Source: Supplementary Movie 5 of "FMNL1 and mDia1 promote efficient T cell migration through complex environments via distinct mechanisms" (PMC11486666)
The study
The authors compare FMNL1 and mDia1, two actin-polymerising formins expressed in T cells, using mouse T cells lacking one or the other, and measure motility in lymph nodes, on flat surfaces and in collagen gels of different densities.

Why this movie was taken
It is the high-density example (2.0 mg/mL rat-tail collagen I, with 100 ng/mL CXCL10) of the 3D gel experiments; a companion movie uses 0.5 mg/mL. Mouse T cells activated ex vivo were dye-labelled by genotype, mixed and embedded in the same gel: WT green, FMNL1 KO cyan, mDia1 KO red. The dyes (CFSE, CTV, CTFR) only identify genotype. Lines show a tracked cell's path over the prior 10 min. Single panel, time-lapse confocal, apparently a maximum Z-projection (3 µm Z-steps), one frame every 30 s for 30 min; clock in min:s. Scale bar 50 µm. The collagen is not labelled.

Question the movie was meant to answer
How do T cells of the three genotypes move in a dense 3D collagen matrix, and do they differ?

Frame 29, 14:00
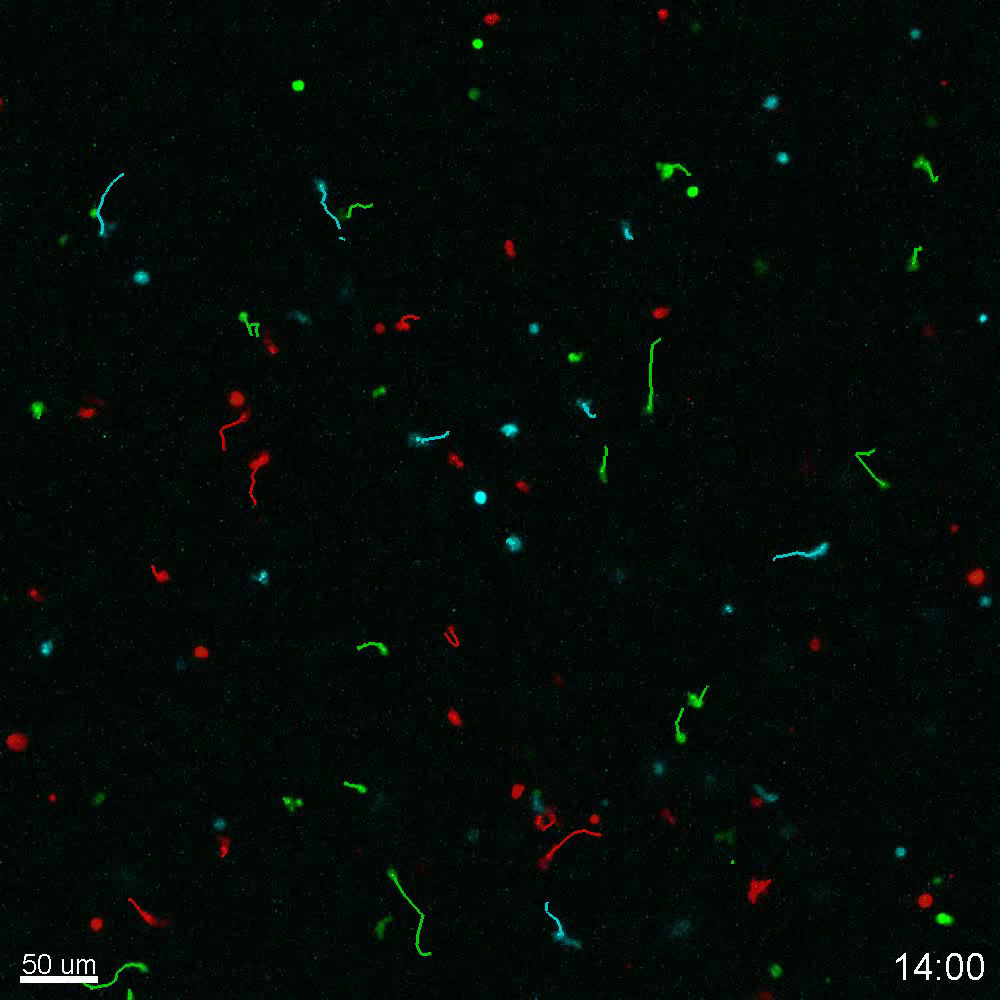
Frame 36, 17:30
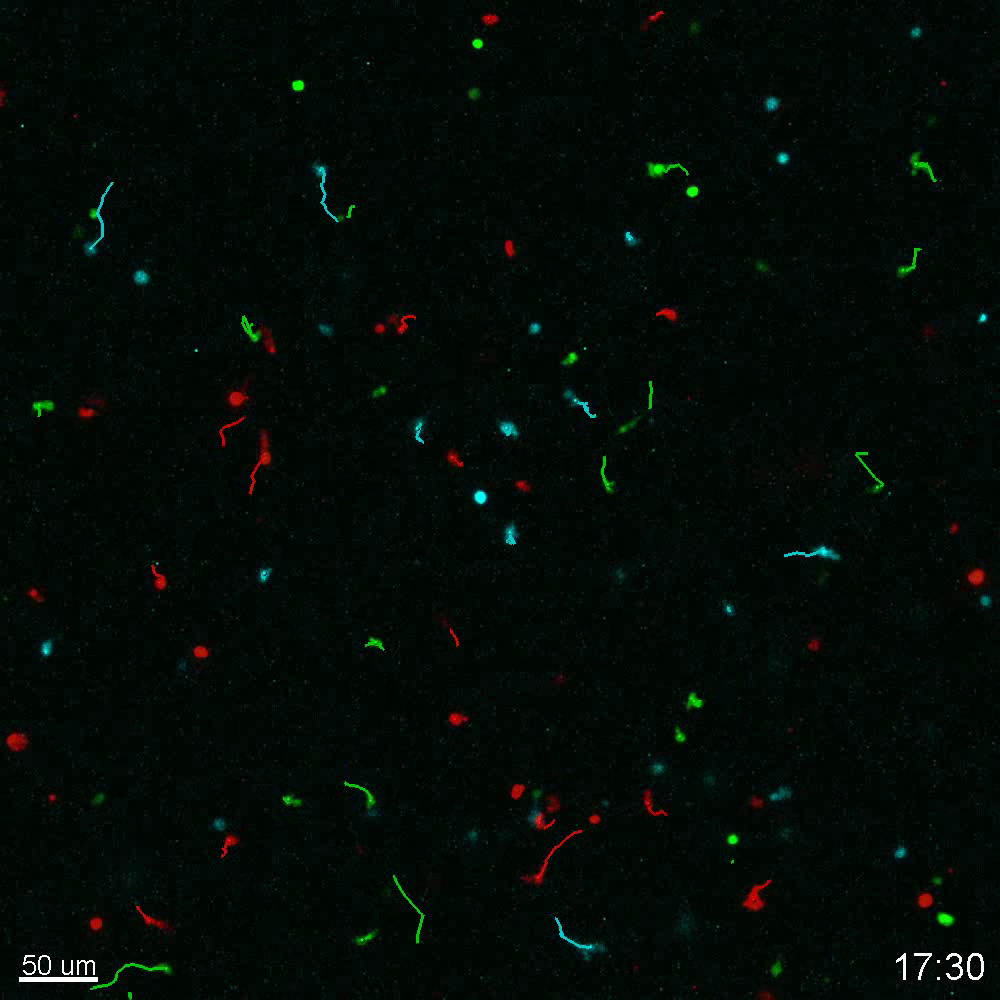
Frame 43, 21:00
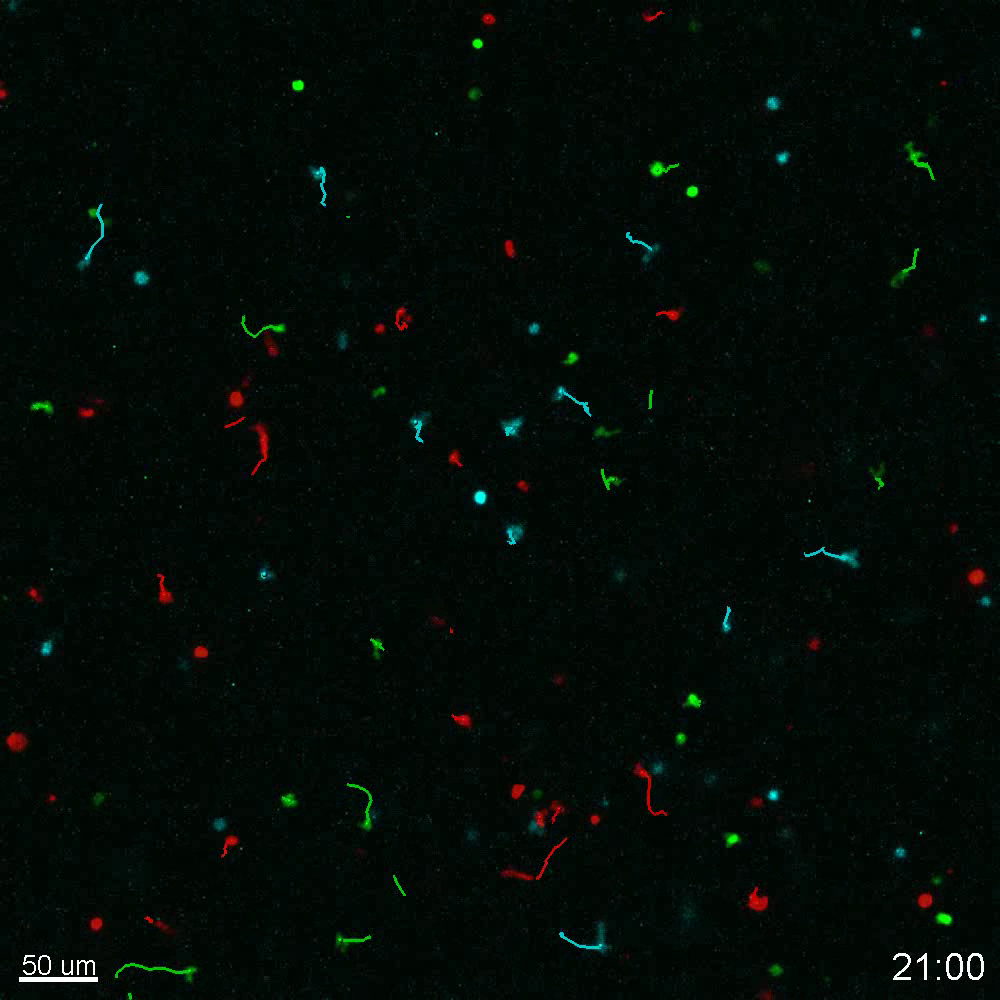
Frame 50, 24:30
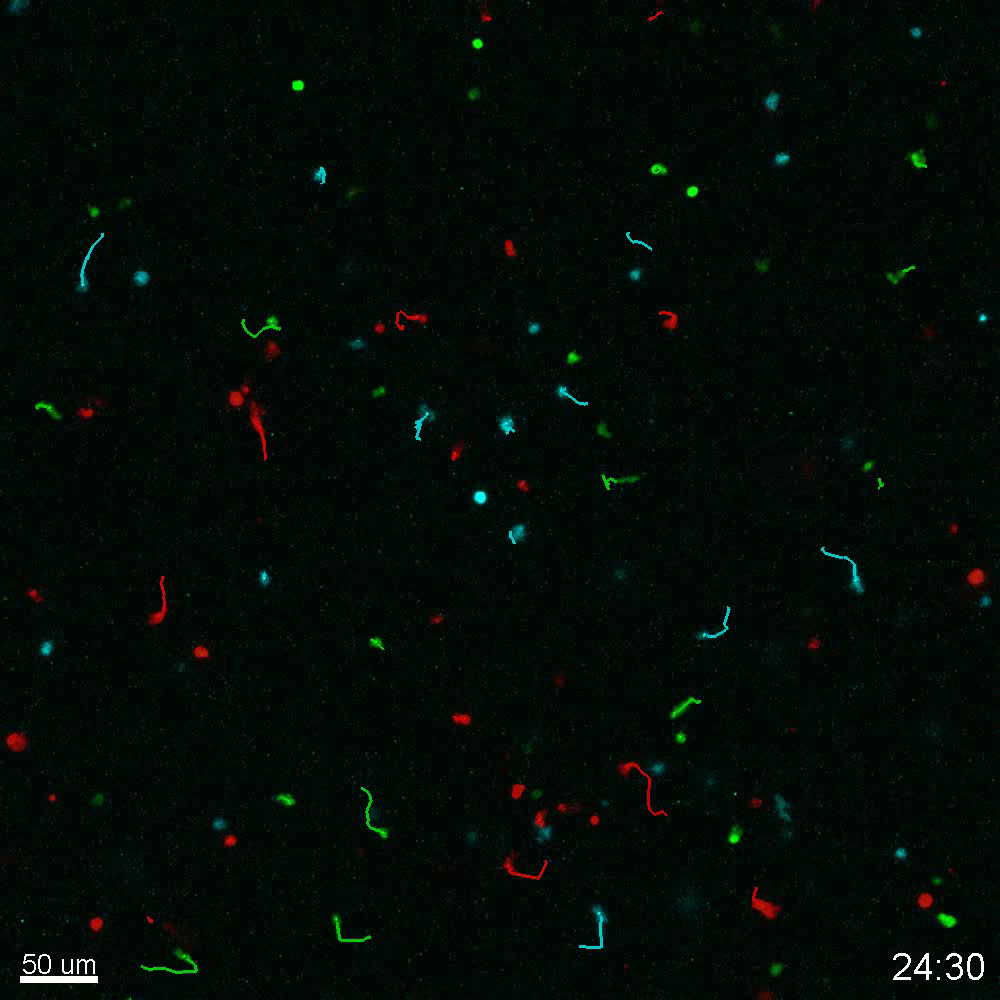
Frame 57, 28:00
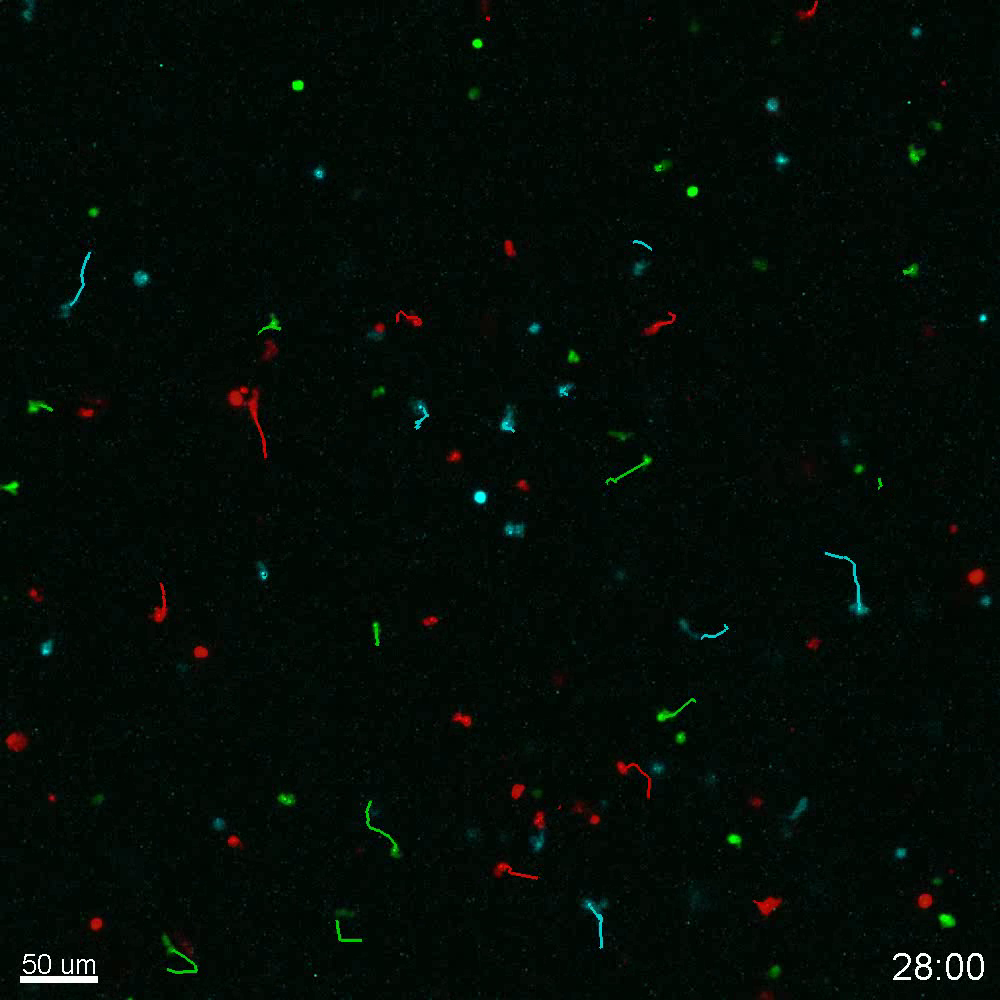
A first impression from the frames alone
Front and cell body separate in time: thin leading process first, bulk transfer minutes later, then a run. Seen: a thin front sits about 13-15 µm ahead while the body stays put. From about 19:00 the widest part shifts about 20 µm forward while tip and tail move only about 5 µm each, and the cell then runs on about 12-14 µm. Known: the nucleus limits passage through small pores, and other work places FMNL1-built actin behind the T-cell nucleus. Inference: this is a delayed nuclear translocation that is eventually rescued, so mDia1 loss might lengthen the lag between protrusion and body passage without blocking it. An effect on dwell time could be missed by mean speed. This is one cell, and the nucleus is unlabelled.

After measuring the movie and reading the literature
T cell sends front ahead, body follows gradually
In dense collagen, one mDia1-lacking T cell pushed a narrow front about 20 µm ahead while its bright rear stayed put for minutes and its contents flowed forward gradually; cells that do have mDia1 do the same in the same gels, so nothing here ties it to losing mDia1.

What is not tested comes first. Neither nucleus, actin nor collagen is labelled, so 'delayed nuclear translocation' cannot be checked here.

The flagged cell is one mDia1 knockout T cell in the dense-gel movie. Between 15:00 and 19:00 a narrow front grows about 15 µm, reaching 16-20 µm ahead of the brightest part, which hardly moves. That half of the observation is right.

The second half needs correcting. The contents do not wait and then jump. The rear share of dye falls steadily, 0.89 at 15:00, 0.50 at 19:00, 0.29 at 20:30 and zero at 23:00, and the centroid moves at about 2 µm/min before and after the supposed transfer. The reported 20 µm shift (14-16 µm here) comes from asking where a nearly uniform tube is widest. The anchored tail after 21:00 is the track line, drawn in the cell's own colour.

Is it about mDia1? In the main movie, episodes with a lead of at least 10 µm occur in 3/13 mDia1 knockout, 2/13 FMNL1 knockout and 0/19 wild-type moving cells (knockout versus wild type p=0.058). At 8 µm they occur in 7/13, 3/13 and 5/19 (p=0.15). Video10 would be the replicate, but its caption and Figure 6B assign different genotypes to what looks like the same field in the same colours. All three colours give raw hits there and two give convincing ones, so at least one genotype that has mDia1 does it. Two of twelve hold-time tests reach p<0.05 (0.017, 0.035), and each vanishes under the other labelling. A modest effect is neither shown nor excluded.

Dense matrix may favour the pattern: 18/127 moving cells against 1/64 at 0.5 mg/mL (p=0.004), or 10/127 against 0/64 after checking by eye (p=0.033). This weakens when cells are matched for speed (8/55 versus 1/30, p=0.15), and the dense nocodazole movie does not differ from low density (5/103, p=0.41).

The paper imaged labelled nuclei. Figure 7A shows an mDia1 knockout cell around a restriction and Figure 7C finds normal nuclear deformation in this genotype. It plots arrest, raised in both knockouts, but I found no passage time by genotype. Front-first, nucleus-after passage of T cells in dense collagen is already described (PMC8416057).

Verdict: a real episode in one cell, partly mis-described, most likely ordinary confined migration. Measuring the lag by genotype in recordings like those of Figure 7 would settle the rest.

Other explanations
1. mDia1 loss lengthens the protrusion-to-body lag: about 12% as a real genotype effect. FOR: in the main movie, the only dense movie here with agreeing genotype labels, 3/13 mDia1 KO versus 0/19 WT cells have an episode at >=10 µm (p=0.058; all 3 convincing by eye; FMNL1 KO 2/13 raw, 1/13 convincing). Hold times: at 7/8 µm, caption labels, longer than WT (p=0.017); at 10/10, Fig 6B labels, longer than FMNL1 KO (3.5 versus 2.0 min, p=0.035). AGAINST: these are 2 of 12 uncorrected tests; the first becomes p=0.97 with Fig 6B labels, the second p=1.0 with caption labels; the other WT comparisons give p=0.15-0.28 under either labelling; main movie at >=8 µm, 7/13 versus 5/19, p=0.15; pooled cells with an event, WT versus mDia1 KO, p=0.38 (5/44, 9/44, caption) or 1.0 (6/50, 5/39, Fig 6B). Holds from one cell are not independent (index cell gives 5 at 8/8). Paper: mDia1 KO nuclear ellipticity not different (Fig 7C).
2. The bright rear of this cell is its nucleus, delayed at a pore: about 50%, untestable here; compatible with the best reading. The smooth dye flow does not decide it, since the dye need not report the nucleus.
3. Rear-adhesion or uropod-retraction delay: about 20%; not tested.
4. Oblique rise of the front through the 3 µm Z-steps in a maximum projection: about 15%; the front starts dim and brightens.
5. Track-line artefact: rejected for the front (no line lies ahead), accepted for the still tail after 21:00.

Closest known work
Nearest opened: PMC8416057 (passages). Same: T cells (CTLs) in dense collagen, actin protrusions lead through confinement, microtubules and nucleus follow; velocity tracks nuclear deformability. Differs: no formin knockouts. Left as new: only a possible mDia1 effect on the lag, which these movies do not establish.
PMC3777879 (opened, passages): Myosin-IIA-null T cells thread front and much cytoplasm across endothelium but fail to complete nuclear passage. Differs: endothelium, myosin.
PMC7308091 (opened, passages): FMNL1 behind the nucleus; FMNL1 KO nuclei lag in transmigration, cells impaired at 3 µm constrictions. Differs: not mDia1.
PMC6627020 (opened, passages): saltatory nuclear passage in collagen, HT1080 tumour cells.
PMC3832380 (not opened, abstract opening): mDia1-/- T cells, impaired LFA-1 adhesion, migration and microtubule polarization.
PMC11338266 (not opened, abstract opening): tumour-cell nuclei in hydrogel channels.

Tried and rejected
Two other red cells as index cell. A detector with absolute threshold 30, replaced by one using 20% of each cell's own brightness, since cyan is dim; that first version found mDia1 KO 2/12, WT 0/15 and FMNL1 KO 0/10 in the main movie. Positive control: the second detector recovers the index cell's hold. Audit by eye, unblinded, of the 19 hits in the main movie, Video10 and Video4: about 10 convincing; false positives come from touching neighbours, and faint or blob-like cells are ambiguous. Genotype tests pooled with Video10 are unreliable because of the label conflict; both labellings are reported. Speed-matched density tests: 2-5 µm/min p=0.15 and 0.08; 3-6 µm/min p=0.13; 0-3 µm/min p=0.011. A check failed (missing module).

